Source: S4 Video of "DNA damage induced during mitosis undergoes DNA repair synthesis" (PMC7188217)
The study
The authors use a focused 780 nm femtosecond laser to damage DNA in a submicron spot on chosen chromosomes of live dividing cells, then study the response to the damage and the later fate of the cells.

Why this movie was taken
It belongs to the fate-tracking experiments, in which cells damaged in metaphase, anaphase or G1 were followed by time-lapse for at least 40 h. Here the cell was damaged in anaphase. The cells are probably U2OS (human osteosarcoma), the paper's default line; the caption does not name the line. No drug treatment is stated for this movie. Single panel, transmitted-light greyscale (phase contrast), no fluorescent marker. Damage was made through a 63x objective; follow-up used a 20x objective for a wider field. Cells were plated on gridded glass-bottom dishes. A thin drawn outline surrounds a cell region in the first and last frames; the paper does not explain it. The printed filenames carry a date and clock, spanning about 43 h over 284 frames (about 9 min per frame on average). No scale bar is visible.

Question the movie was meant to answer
What happens to a cell, and to any daughters, over the roughly two days after laser damage to its chromosomes in anaphase?

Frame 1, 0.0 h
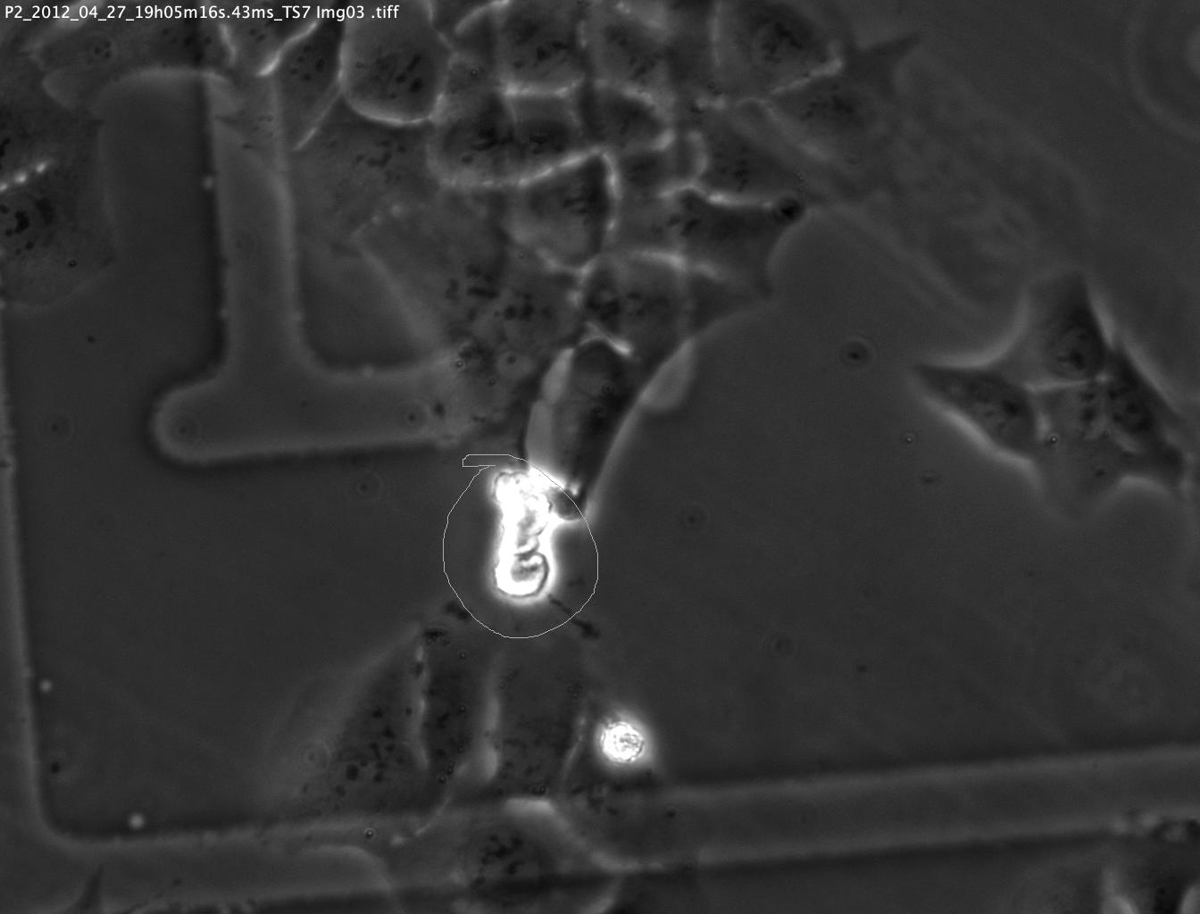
The system is a colony of cultured human tumour cells, probably U2OS, in which one cell was laser-damaged during anaphase, as its sister chromatids were being pulled apart. Normally an actomyosin ring then cleaves the cell, nuclear envelopes re-form, and the two daughters flatten, re-adhere and enter G1. From other work, mitotic cells detect double-strand breaks and mark them with γH2AX, but they restrain much of the downstream repair until G1, and anaphase is past the point where the spindle checkpoint could hold the cell back. Damage made here may therefore pass to one or both daughters, and the experiment asks whether they arrest, die or divide again.

The outlined cell, presumably the target, already has two rounded lobes joined end to end, consistent with late cleavage or a newly separated pair. Both lobes are still thick and poorly spread, which makes them phase-bright, and their surfaces look lumpy, possibly from the blebbing common at mitotic exit. Chromosomes and the lesion cannot be resolved. The surrounding interphase cells lie flat, some packed into an island, with open substrate beside them for spreading; they offer an unirradiated comparison. A separate small, bright, round cell below could be mitotic or dying.

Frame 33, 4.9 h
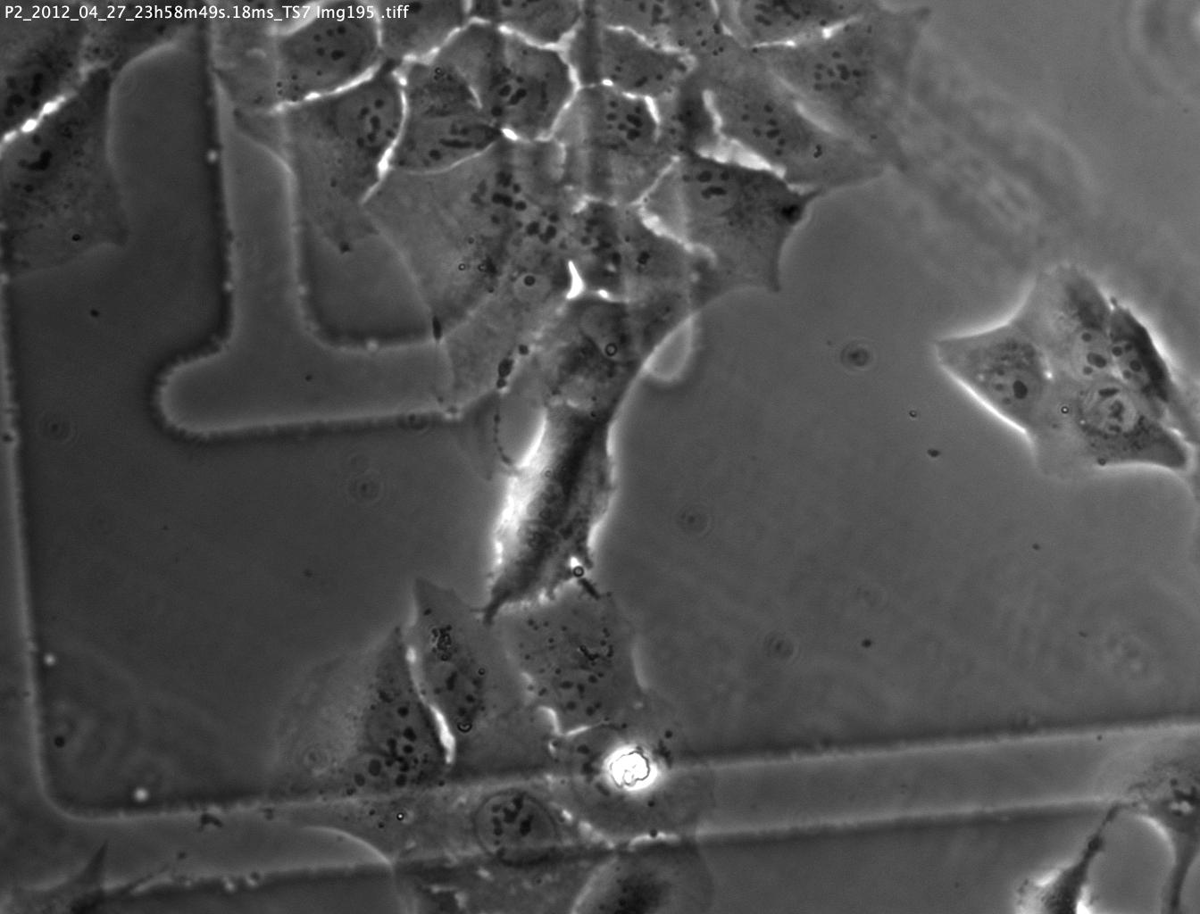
The target leaves mitosis alive, but its cleavage appears to fail. By 0.3 h (19:24) the furrow has pinched it into two rounded lobes with a sharp border between them, which persists to about 20:11. The lower lobe darkens and flattens first, while the upper stays round and bright. Over the next hour or so the border opens: by 1.7 h both lobes have lost their rounded form, with only a notch left on one flank, and by about 21:26 they are one continuous body. This fits furrow regression before abscission, although two tightly overlapping daughters are not yet excluded. In PtK2 cells, laser damage to chromosome tips in anaphase can make the furrow regress, whereas damage to chromosome arms or cytoplasm does not (PMC2928297); the site hit here cannot be seen.

The merged body then elongates into a strip but stays thick, with a strong halo along one flank. By 4.9 h two faint rounded outlines, probably nuclei, lie one above the other inside it with no border crossing the cell. The flat cell at its island end is a separate neighbour, already in interphase when the movie starts.

The separate round cell below stays round for nearly five hours, which makes death or poor attachment likelier than normal mitosis.

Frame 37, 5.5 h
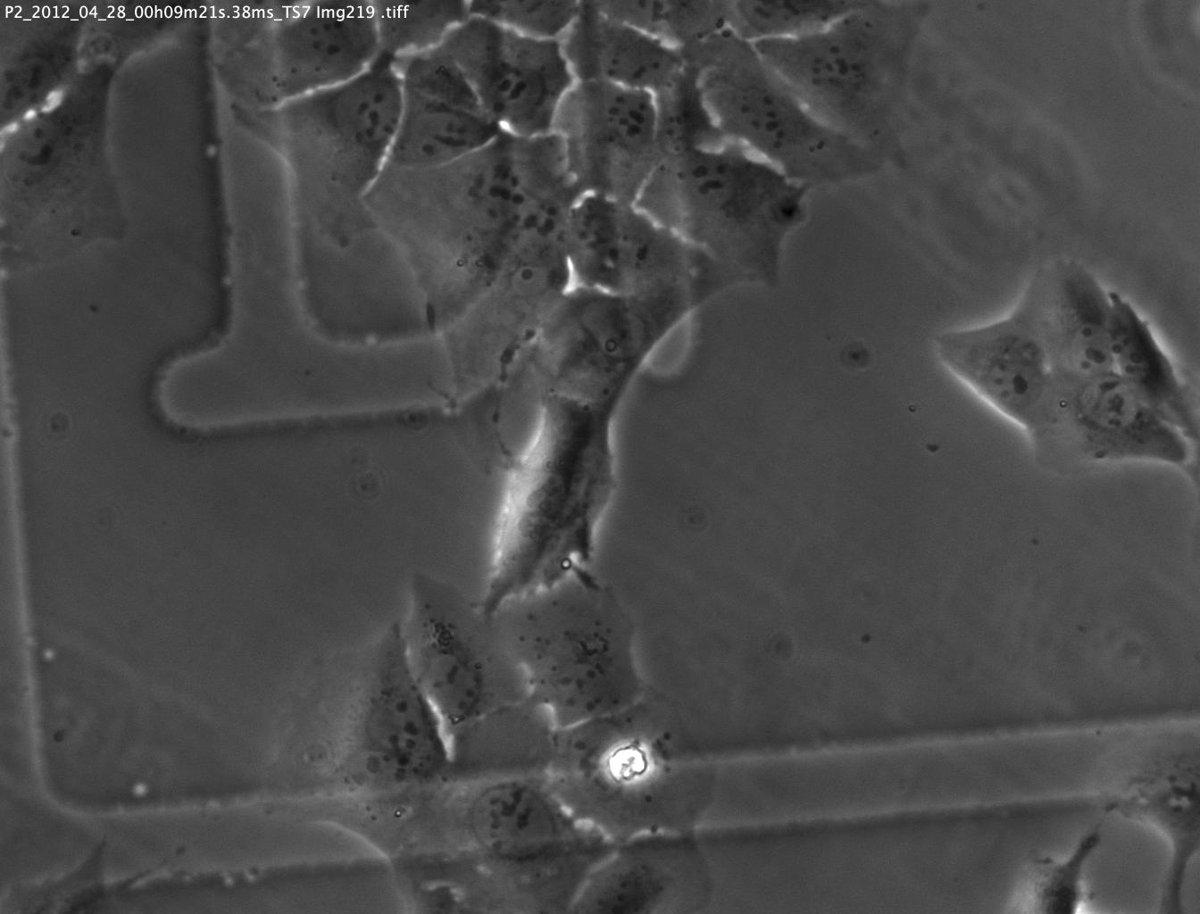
The target does not visibly change over these ten minutes by the clock (23:58:49 to 00:09:21), about five hours after the movie began. Four frames are taken within about 70 seconds, followed by a nine-minute gap. The body keeps its length, its thick haloed flank and its thin tail, and the brief brightening follows the exposure rather than any rounding of the cell. Re-spreading is therefore slow at this stage, with adhesion and cortical tension probably close to balance.

Two rounded outlines, probably nuclei, remain one above the other inside the body. No bright border separates them, unlike the contacts between neighbouring island cells, so one cell holding both nuclei is the likelier reading. The neighbours stay flat and in place, as expected over so short a time.

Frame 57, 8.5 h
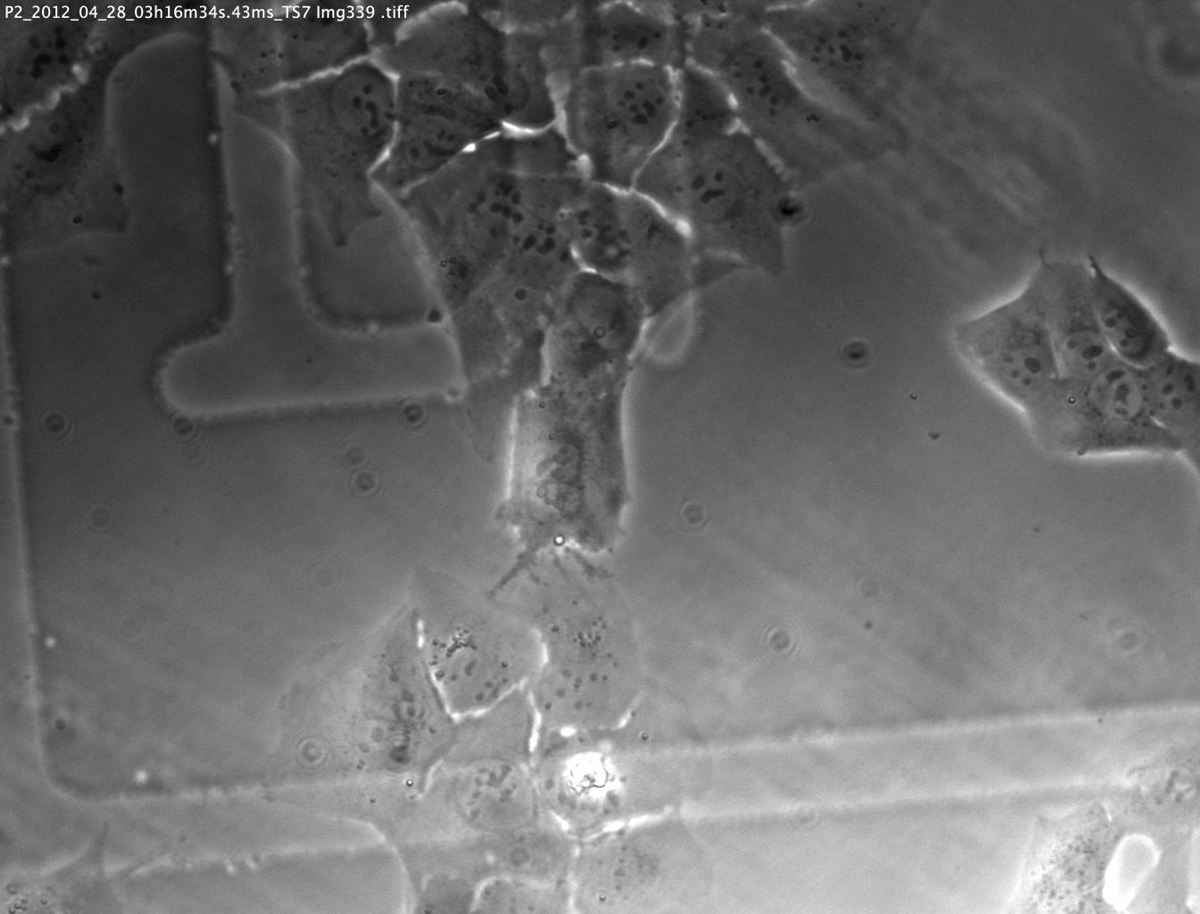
The target spreads and broadens over about three hours by the clock (00:09 to 03:16), and two nuclei become clear inside it. Its spindle-like body becomes a wider block, though a strong halo shows it is still thick until the exposure brightens late in the interval. Adhesions and actin-driven edges are probably taking over from the rounded cortex. The lower end draws back slightly, its long tail shrinking into short, branched processes that look like retraction fibres still anchored near the neighbour below.

From about 01:34 two abutting oval outlines stand out, each with its own dark, nucleolus-like bodies. No cell border runs out from the gap between them, so this is most simply one binucleate cell left by the earlier loss of the furrow. If the dark bodies are nucleoli, both nuclei have probably restarted ribosomal transcription, as expected in G1. The rounded nucleus at the island end belongs to the separate neighbour that was already flat there at the start.

The small bright cell stays round and crumpled beyond a usual mitosis, favouring a dead or dying cell on a flat neighbour. Undamaged neighbours keep remodelling their contacts.

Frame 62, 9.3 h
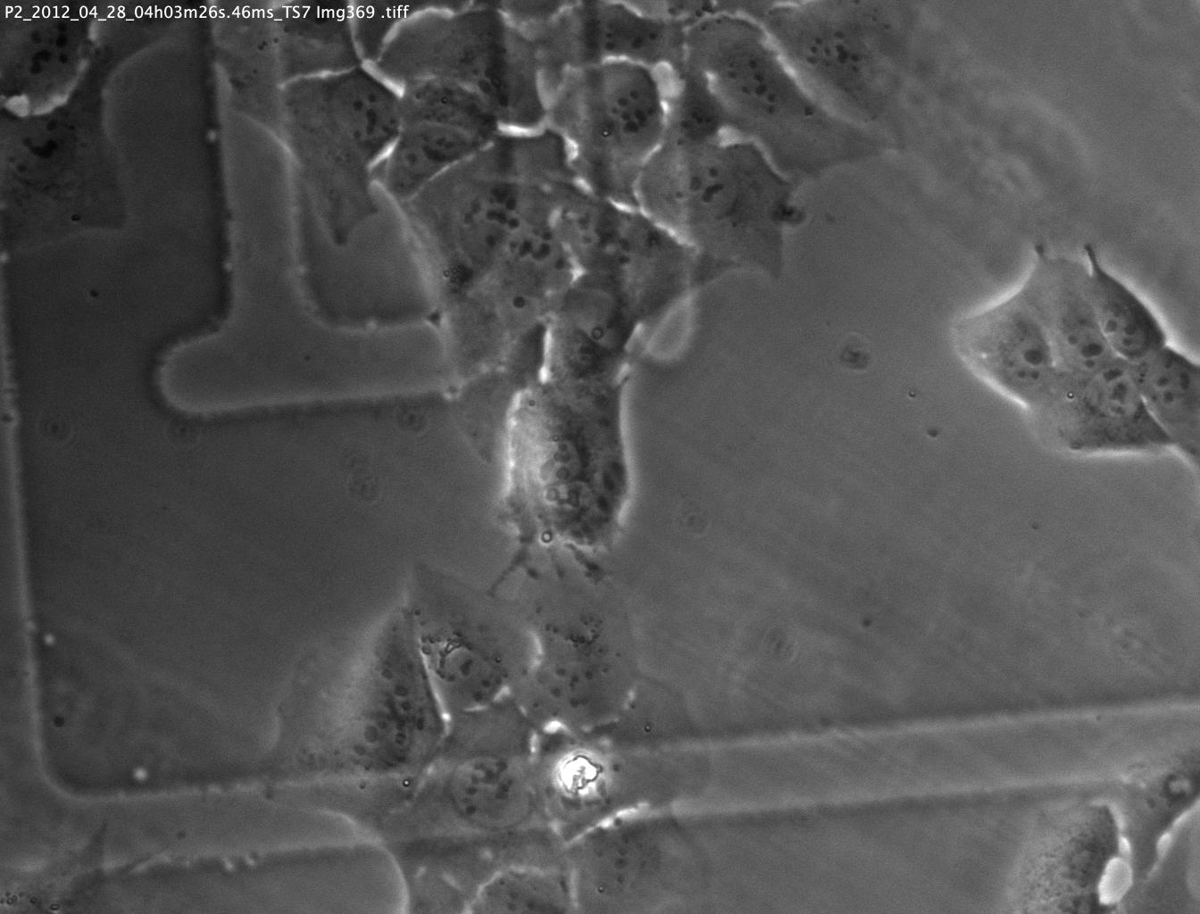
The target stops spreading and settles into a compact, contracted shape over these 47 minutes. Its lower end shortens slightly and rounds its corners, while a halo along its flanks shows it remains thick. Its free end stays tethered by short, branched retraction fibres, with no broad lamellipodium advancing from it. Cortical tension and adhesion are probably near balance, perhaps with contraction slightly ahead.

The two abutting nuclei persist side by side in this one body, each with nucleolus-like bodies and with no border between them, which further supports binucleation. Toward the island the strip narrows where the target meets the smaller neighbouring cell, whose rounded nucleus is its own.

The small bright cell remains round and crumpled, again favouring death over normal mitosis. Undamaged island cells keep shifting their bright contacts while staying flat, so the target's thickness is not shared by most neighbours. That could reflect damage, failed division or simply its recent exit from mitosis.

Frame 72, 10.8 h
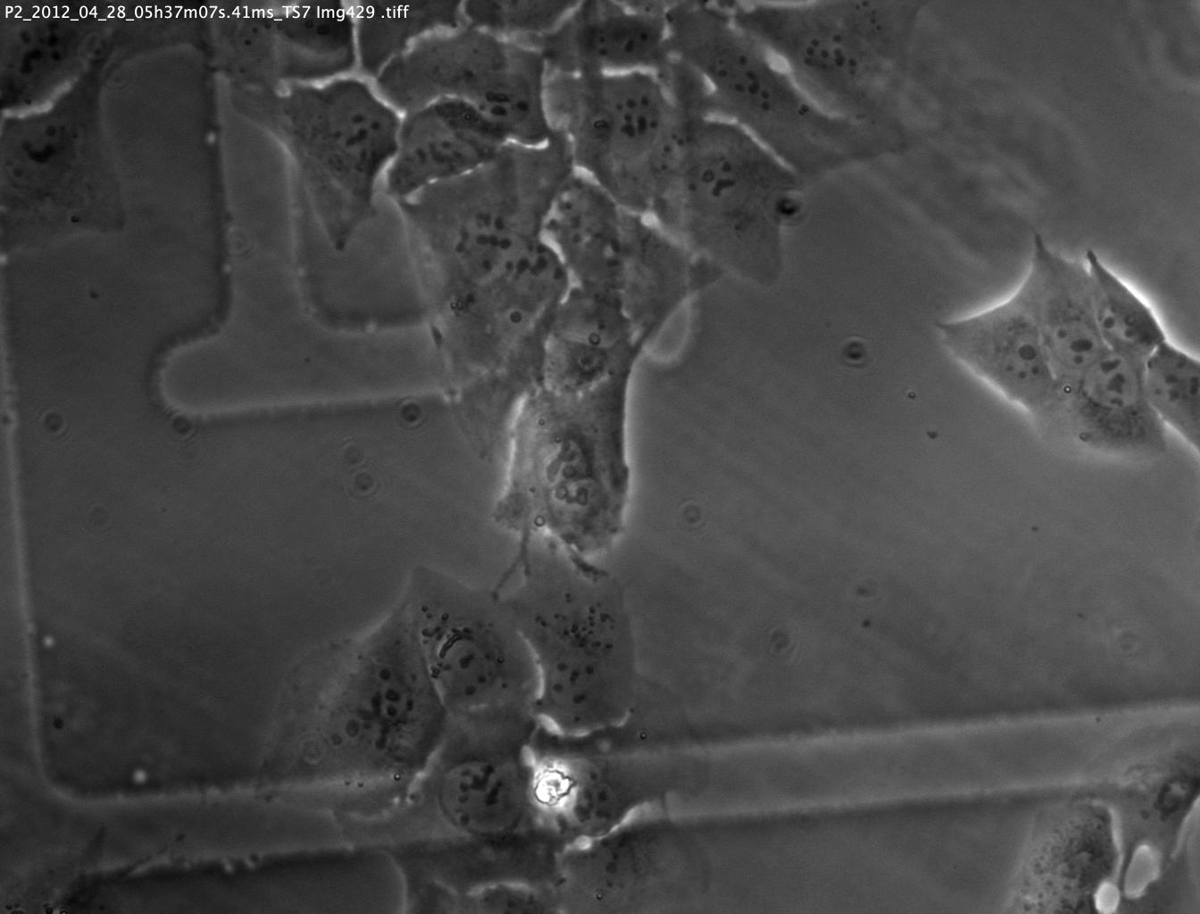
The target changes little over these 94 minutes by the clock (04:03 to 05:37) and now reads clearly as one interphase cell with two nuclei. The two ovals sit against each other, each with curved, dark nucleolus-like bodies, and the cytoplasm around them is continuous. The flank halo rises and falls with the exposure rather than shrinking steadily, so further flattening is not shown. Two similar nuclei are what a regressed furrow would leave, each formed around one set of separated chromatids; whether chromosomes were also missegregated cannot be seen.

The smaller cell beside the island keeps its own rounded nucleus and granular cytoplasm, with a curved border toward the target, as a separate neighbour would. The target's free end advances little and keeps only a few thin fibres. The small bright cell, still crumpled, shifts sideways and exposes a neighbour's nucleus beside it, fitting a dead or dying cell carried on a living one.

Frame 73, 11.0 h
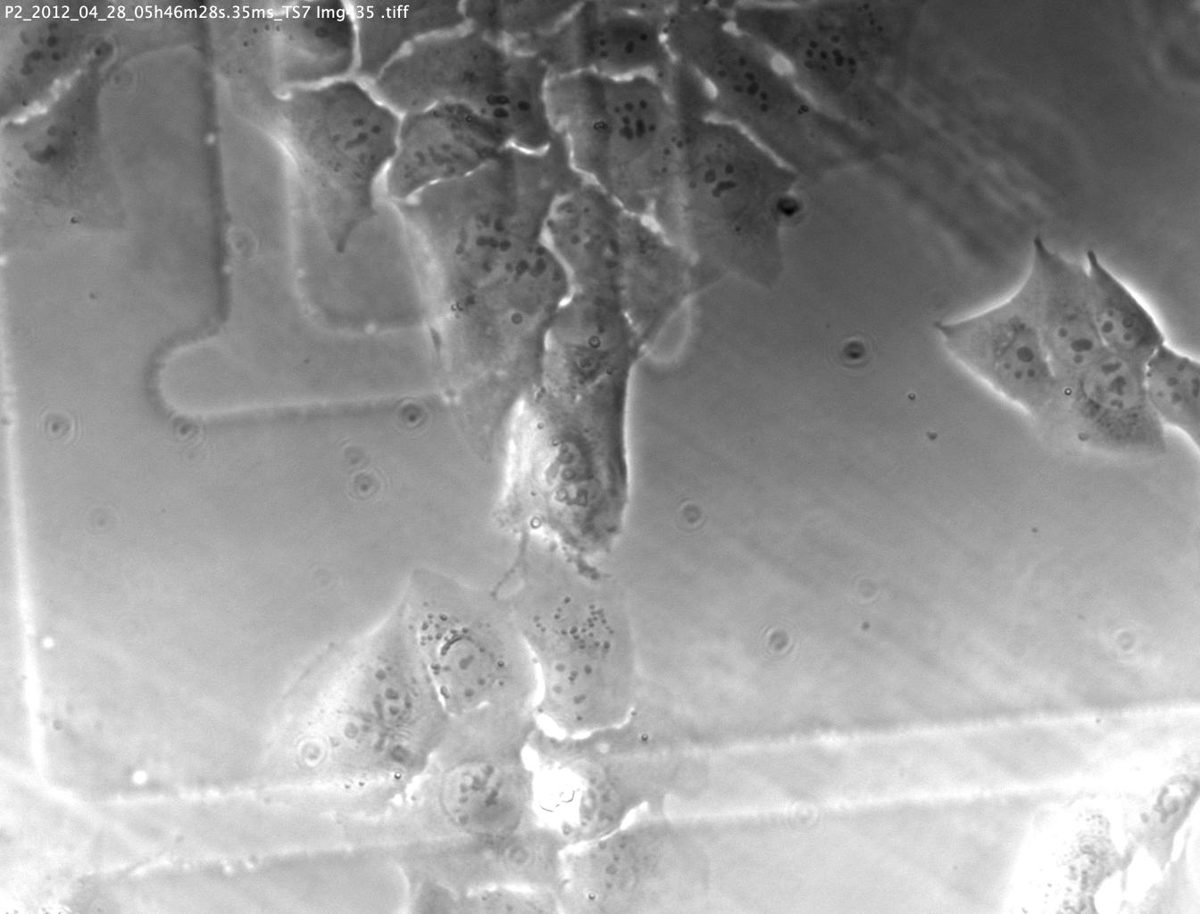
The target does not visibly change over these nine minutes by the clock (05:37 to 05:46). The whole-field brightening, strongest toward the lower part, comes from illumination, so the brighter flank of the target cannot be read as renewed rounding. The cell keeps its outline, its contact with the neighbour at the island end and the thin fibres tethering its free end, with no new lamellipodium. Adhesion and cortical tension therefore probably remain near balance, now nearly eleven hours after the movie began.

The two nuclear ovals with dark, nucleolus-like bodies persist under this different lighting, which makes them real structures rather than an effect of one frame's focus, and fits a binucleate cell settled in interphase. The undamaged neighbours also hold their shapes and contacts, and the small bright cell stays in place, too overexposed to judge further.

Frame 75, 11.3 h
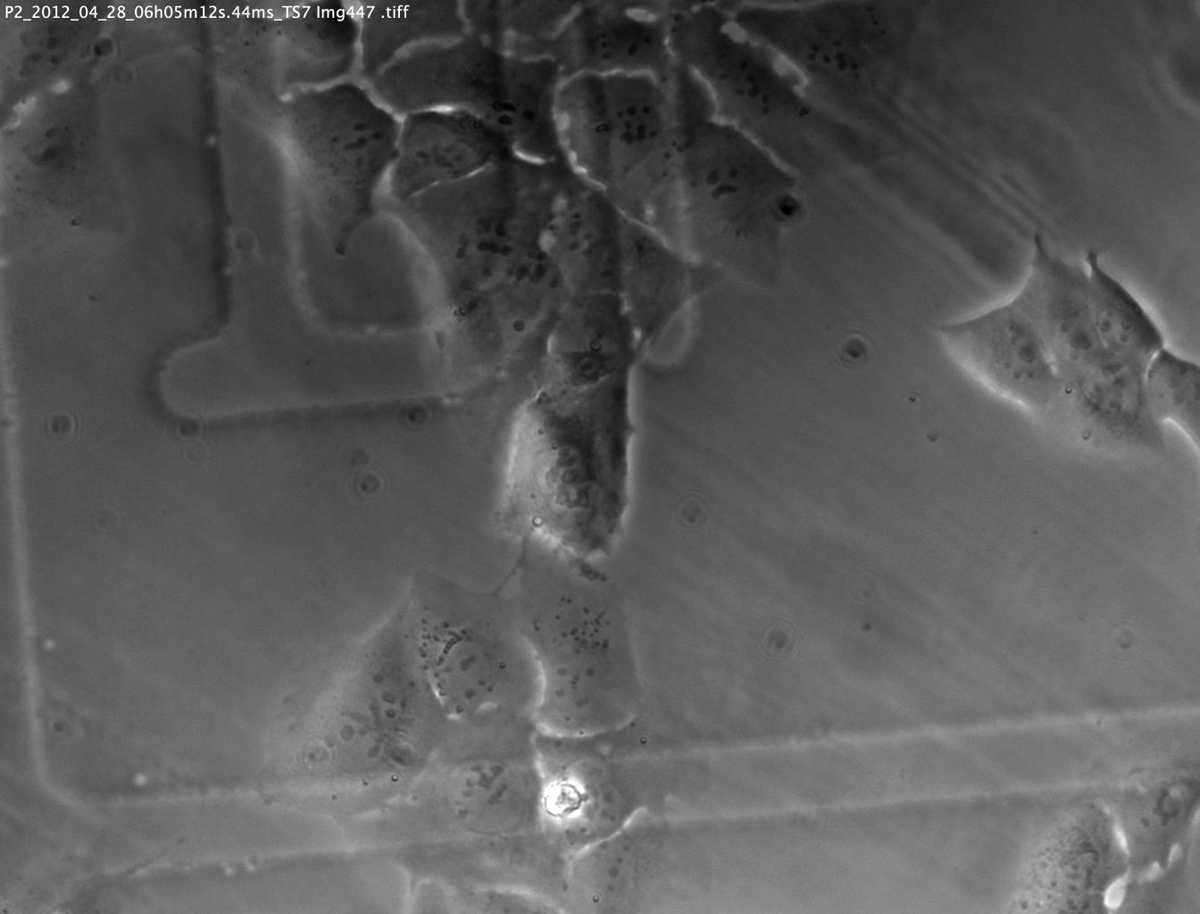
The target stays alive, attached and nearly static over these 19 minutes by the clock (05:46 to 06:05), so neither cell death nor renewed mitotic rounding is under way about eleven hours after the movie began. It keeps its width, its steep flank and its two abutting nuclei. Its free end puts out no lamellipodium. The forked tether there now looks like a single thin fibre, probably because one weakly anchored retraction fibre let go or thinned, though dimming and slight defocus could hide a branch.

The edge crossing the strip marks the contact between the target and the smaller neighbour at the island end. It lies above both of the target's nuclei, so it is not a border between two daughters.

With the glare reduced, the small bright cell again appears round and crumpled on a flat neighbour, still favouring death. The undamaged side group keeps its shape, and its blurred nucleoli reflect focus rather than nuclear change.

